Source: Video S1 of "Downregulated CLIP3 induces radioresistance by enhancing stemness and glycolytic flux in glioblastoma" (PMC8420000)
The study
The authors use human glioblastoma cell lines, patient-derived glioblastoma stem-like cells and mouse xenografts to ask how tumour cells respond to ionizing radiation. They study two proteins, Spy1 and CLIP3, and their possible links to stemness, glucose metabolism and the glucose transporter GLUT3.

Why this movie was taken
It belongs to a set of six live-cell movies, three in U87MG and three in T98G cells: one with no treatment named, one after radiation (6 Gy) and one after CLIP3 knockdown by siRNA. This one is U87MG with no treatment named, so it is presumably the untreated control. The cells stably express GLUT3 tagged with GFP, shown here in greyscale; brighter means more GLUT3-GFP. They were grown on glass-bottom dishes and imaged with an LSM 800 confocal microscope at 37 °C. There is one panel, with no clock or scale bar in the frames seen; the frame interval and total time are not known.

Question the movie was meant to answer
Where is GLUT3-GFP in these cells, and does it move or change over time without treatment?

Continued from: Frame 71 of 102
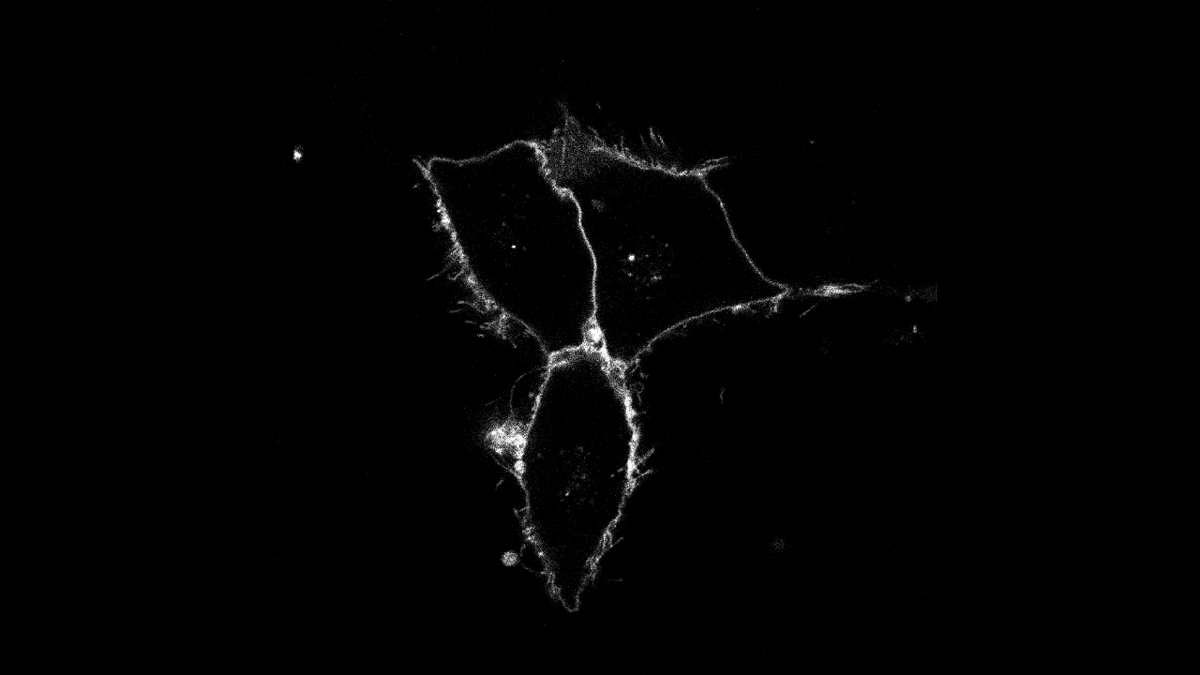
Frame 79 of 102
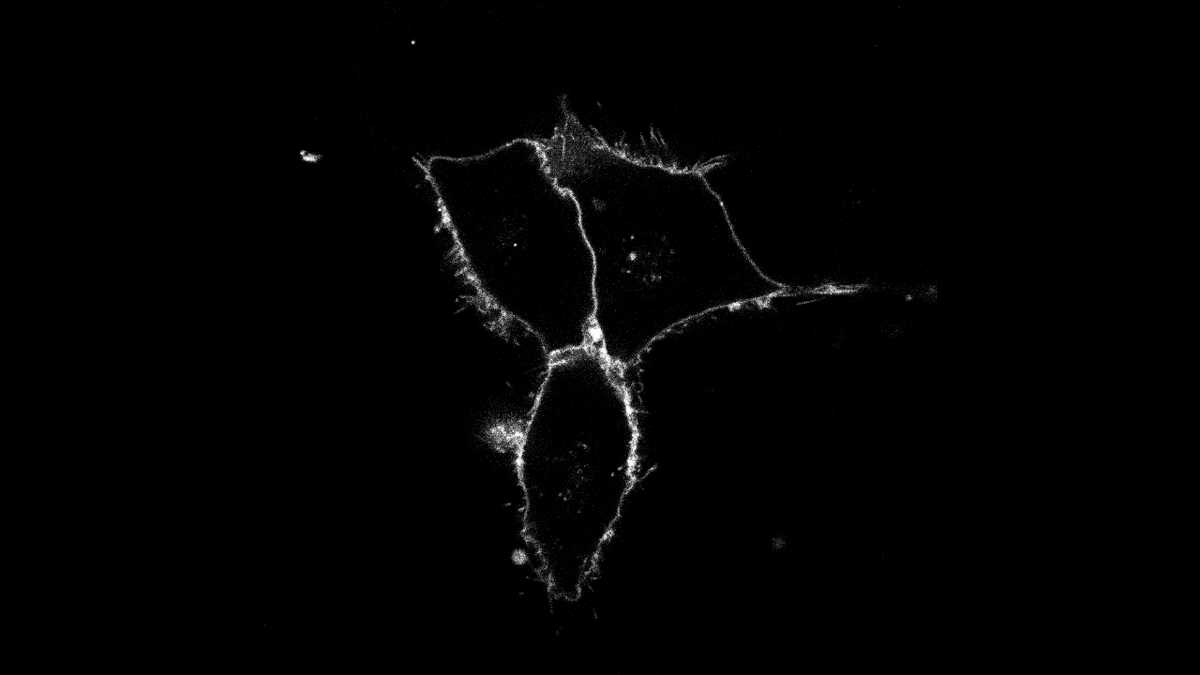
The lower cell loses several protrusions while keeping its GLUT3-GFP outline. The long curved thread that swept over the flank mass breaks into separate pieces and within two or three frames only its base remains, a short stub that is faint by the end. The threads below the mass go at about the same time. One protrusion runs against this trend: a long, straight thread reaches out from the lower edge of the mass, stays for about three frames and is gone, either a brief extension or a shaft tilting through the optical section. On the right flank a forked pair becomes a single thread, and the far tip blunts and draws back slightly, with short threads around it. Actin-driven retraction could do this, but the mass also blurs and the internal spots of both upper cells dim somewhat, so a small focal shift may contribute. The bleb-like bulge at the mass's base becomes less round by the end, as a bleb being reabsorbed might.

The round outside body moves away and then back after the nearby curved thread has gone, arguing against capture.

In the lower cell, puncta facing its neighbours sharpen, and a second spot shows in the upper right-hand cell. Both are probably endosomes moving or entering focus; the surface pool shows no matching loss.

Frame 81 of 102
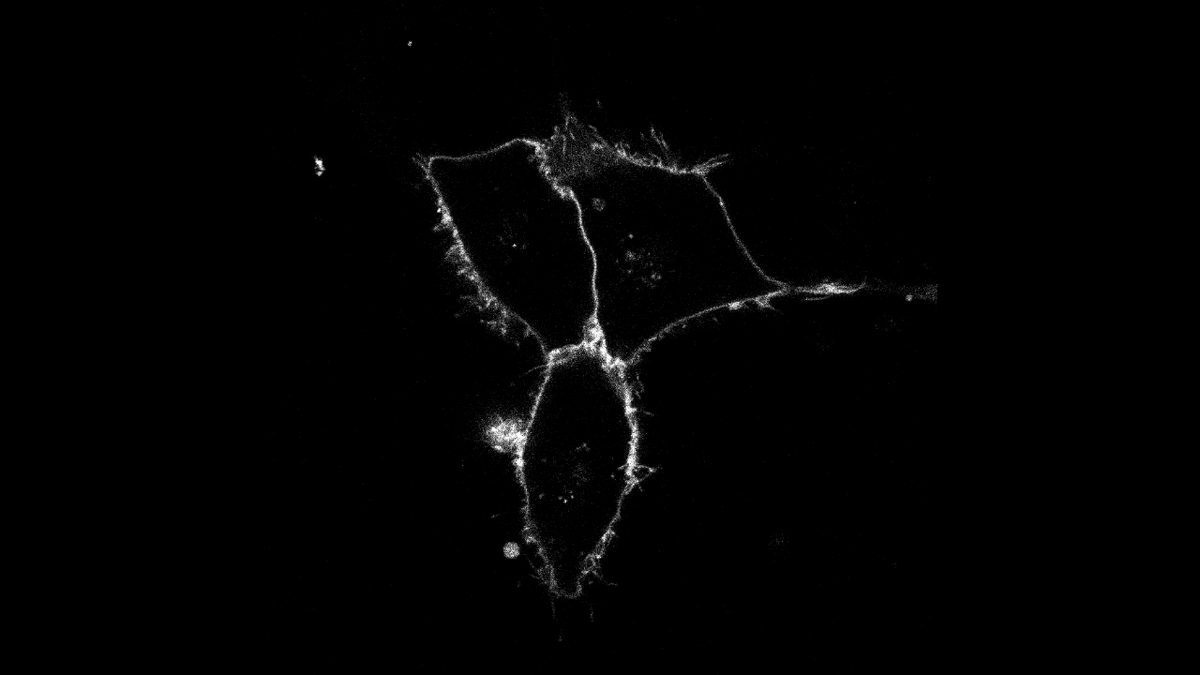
The lower cell starts extending protrusions again while all three cells keep GLUT3-GFP at the surface. At its contact with the left-hand cell, a short thread reaches outward and is longer by the end, close to where the long curved thread was lost. On its right flank, the single thread becomes a pair whose outer ends meet, closing a small triangle against the cell edge. New actin-driven growth could explain both, and filopodia that touch can stick together, though threads tilting into the optical section remain possible. The flank mass brightens and fills in, and the thickened membrane at its base rounds up slightly, so that membrane is still being reshaped.

The upper right-hand cell's long-lived internal spot loses about half its peak brightness in two frames and turns from a compact spot into a fuzzy patch. A bright body where the three cells meet dims too, but the small puncta just above and below the spot stay sharp, so a focal shift across the whole cell explains this poorly. The compartment itself has probably moved out of the thin optical section or begun to break up; the frames cannot tell these apart, or exclude loss of GFP fluorescence in an acidic lumen. In the lower cell, a few lower puncta sharpen, probably endosomes, without visible loss from the outline.

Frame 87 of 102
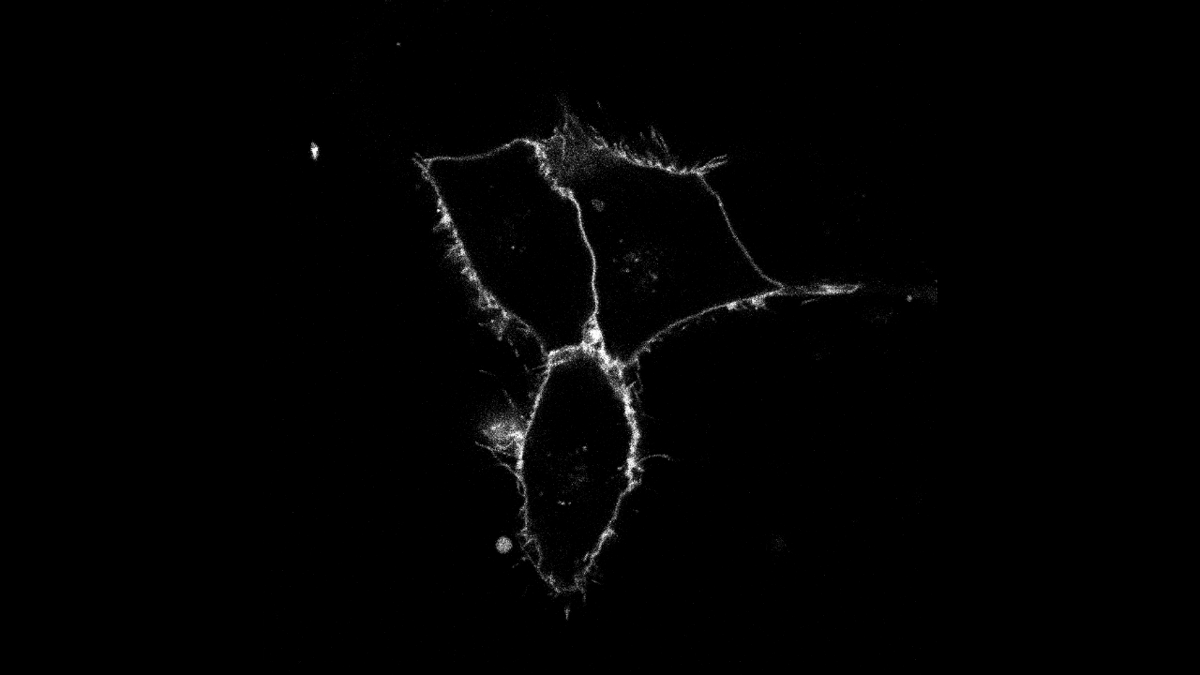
The lower cell builds a new fringe of protrusions around its flank mass while all three cells keep GLUT3-GFP at the surface. Midway through, a curved thread appears just below the mass. By the end it is joined by a second, branching strand and an isolated segment above, while the mass dims and looks more diffuse. Actin-driven extension, or unfolding of stacked membrane into filopodia, could explain both. Threads dropping into the optical section could too, and the segment's missing base points to part of it lying out of plane.

On the right flank, the small triangle opens within a frame or two. Its arms become a longer, shifting thread, then a single curved one, so any sticking between those filopodia was brief. The short thread at the contact with the left-hand cell thins but keeps its stub, and a faint detached segment shows further out at the end.

The upper right-hand cell's long-lived spot continues to go: its fuzzy patch thins into faint specks in the same place by the end, while puncta beside it stay visible. That makes a brief flicker of focus unlikely and leaves the compartment sinking out of plane, dispersing or losing fluorescence. The left-hand cell's spot also dims, so focus may play some part. The lower cell's puncta stay nearly still and do not build up, giving no sign that this remodelling draws GLUT3 inward.

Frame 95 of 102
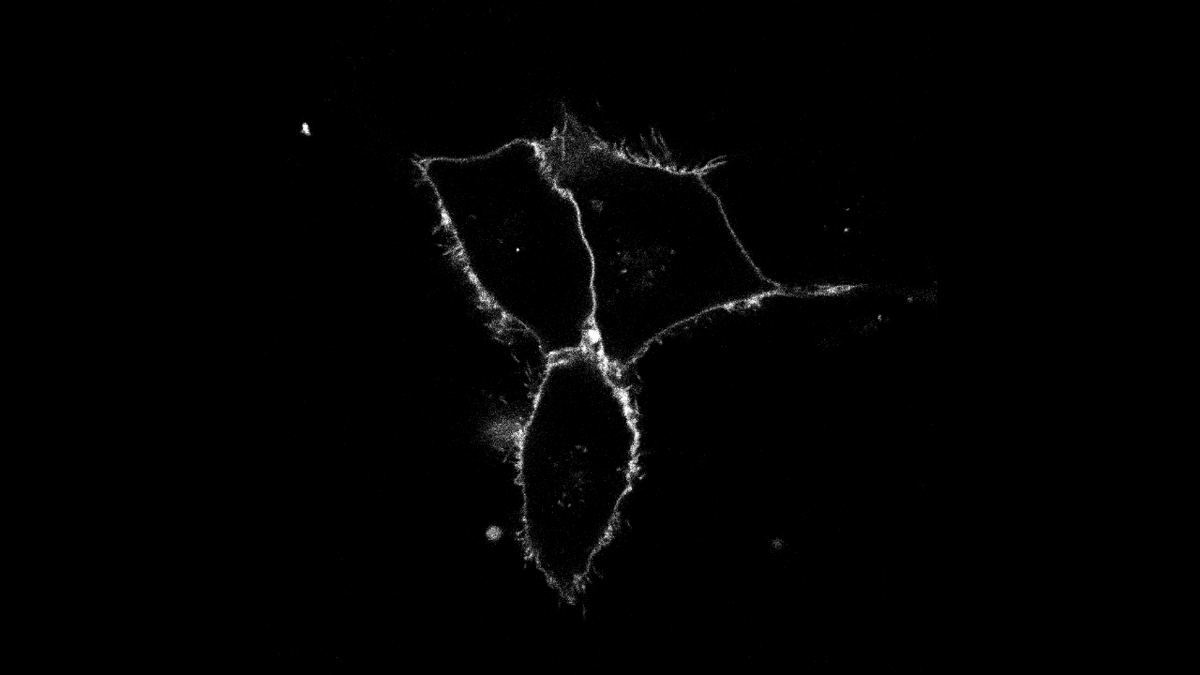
The lower cell trades its long protrusions for a fringe of short ones while all three cells keep GLUT3-GFP at the surface. The right-flank thread straightens, swings up toward the neighbouring cells with its base roughly in place, then shortens and is gone within a few frames. That order suggests a flexible filopodium pivoting before retraction, though its faint base on the way means tilting out of the optical section may contribute. On the opposite flank the branching strand is lost early, another thread shows briefly beside the mass, and a long thread near the left-hand cell's contact comes and goes. Short bristles remain, probably small actin-based protrusions.

The flank mass ends as a diffuse haze with a bright base, so its outer folds have probably moved out of the optical section or flattened.

The left-hand cell's internal spot brightens again, while the lower cell's few lower puncta keep their places and only dim a little in the last frame. Small, opposite changes of this kind suggest focus or slight endosome movement, not a shared shift of GLUT3 inward.

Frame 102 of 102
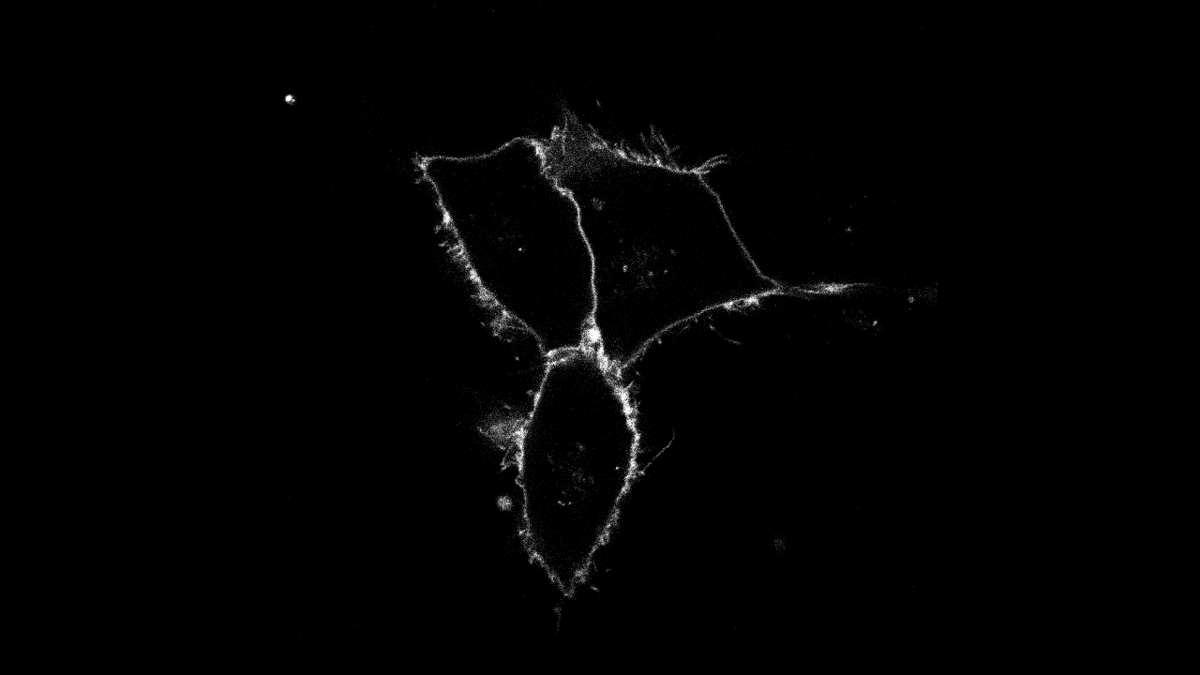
The cells end the movie as they began, with GLUT3-GFP mostly at the surface and the protrusions carrying it still turning over. On the lower cell's right flank, a thread appears joined to the cell, then shows mainly as an outer segment with a faint base, fades, and returns in the last frame as a long, connected filopodium. The segment stage suggests that tilting through the optical section contributes, alongside any actin-driven growth. On the opposite flank, a long, straight thread stands out beyond the hazy mass for about three frames and is lost. A thread beneath the upper right-hand cell appears late and swings within a frame. Strands below the flank mass form an open loop and the mass's outer edge sharpens, so its folds are still being rearranged.

The left-hand cell's spot persists, and the lower cell's lower puncta are distinct again in the same places, so their brief dimming was probably focus.

Across the movie, these presumably untreated cells show no visible net shift of GLUT3 inward. That is a steady distribution, not proof of slow trafficking: balanced endocytosis and recycling would look the same, and measuring them would need photobleaching or surface labelling.

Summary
GLUT3 lets glucose flow down its gradient into the cell. Its surface amount depends on delivery, endocytosis and recycling. Throughout frames 1-102 (real time unknown), three touching U87MG cells carry GLUT3-GFP mainly along their outlines, contacts and filopodia-like protrusions, with only sparse puncta inside.

The cell bodies barely move, but their protrusions keep turning over. The left-hand cell's fringe shortens by frame 6 and regrows by frame 14. The lower cell extends and bends threads around frames 42-49, loses several by 55, regrows some by 63, sweeps a long one along its flank by 71 and loses it by 79. Actin probably drives much of this, though threads also tilt through the optical section. The upper right-hand cell's long outer process changes more slowly: its separate strands gather into a compact bundle and its far end dims. The lower cell's flank mass repeatedly opens and refills, ending dimmer and more strand-like.

Internal spots, probably endosomes or lysosomes, come and go. The brightest, in the upper right-hand cell, stays compact to about frame 79 apart from a brief dip at 64. It then turns fuzzy and fades over frames 80-91, and does not return. The left-hand cell's spot appears at frame 11, fades in place around 21-27 and returns.

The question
GLUT3-GFP is mostly at the plasma membrane, including protrusions, with a small punctate internal pool. The movie answers location clearly for these three cells in one optical section: frames 1, 32, 55, 81 and 102 all show labelled outlines around mostly dark interiors. Stable expression of the tagged protein may favour this: in other work GLUT3 is mainly intracellular in neurons, but can sit mainly at the plasma membrane in other cell types or when overexpressed (PMC4297405).

It answers movement only partly. Labelled protrusions and some puncta change (frames 42-49, 71-79, 81-102), but no net inward shift is visible: each cell has about as many distinct puncta at the end as at the start. Balanced endocytosis and recycling would look the same, and the missing frame interval prevents rates. Total signal falls by nearly a fifth, unevenly between membranes, so focus shifts and possible bleaching limit comparisons of brightness. The movie alone cannot show what radiation or CLIP3 knockdown changes.

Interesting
1. The upper right-hand cell keeps a bristly upper edge beside a smooth outer side edge throughout. This could reflect lasting local differences in actin or adhesion. I am confident of the pattern, not the cause. Co-imaging F-actin and adhesion markers with a general membrane dye would test it, and would show whether GLUT3 is enriched there or simply follows membrane.

2. That cell's bright spot is long-lived, then lost over about ten frames while small puncta beside it stay sharp. A focal shift across the whole cell therefore explains it poorly; the compartment probably sank out of plane, dispersed or was quenched. I am fairly sure of the loss from this section, but unsure why. Z-stacks with LAMP1 and Rab11 markers (neuronal GLUT3 travels through Rab11 endosomes, PMC4297405), plus a pH-insensitive GLUT3 tag, would separate these.

3. The flank mass stays attached while reorganising from a dense clump to strands. It could be a persistent ruffle or blebbing site; confidence is moderate, since attached fragments remain possible. Z-stacks with F-actin, followed by electron microscopy and mild actin or myosin inhibition, would help identify it.

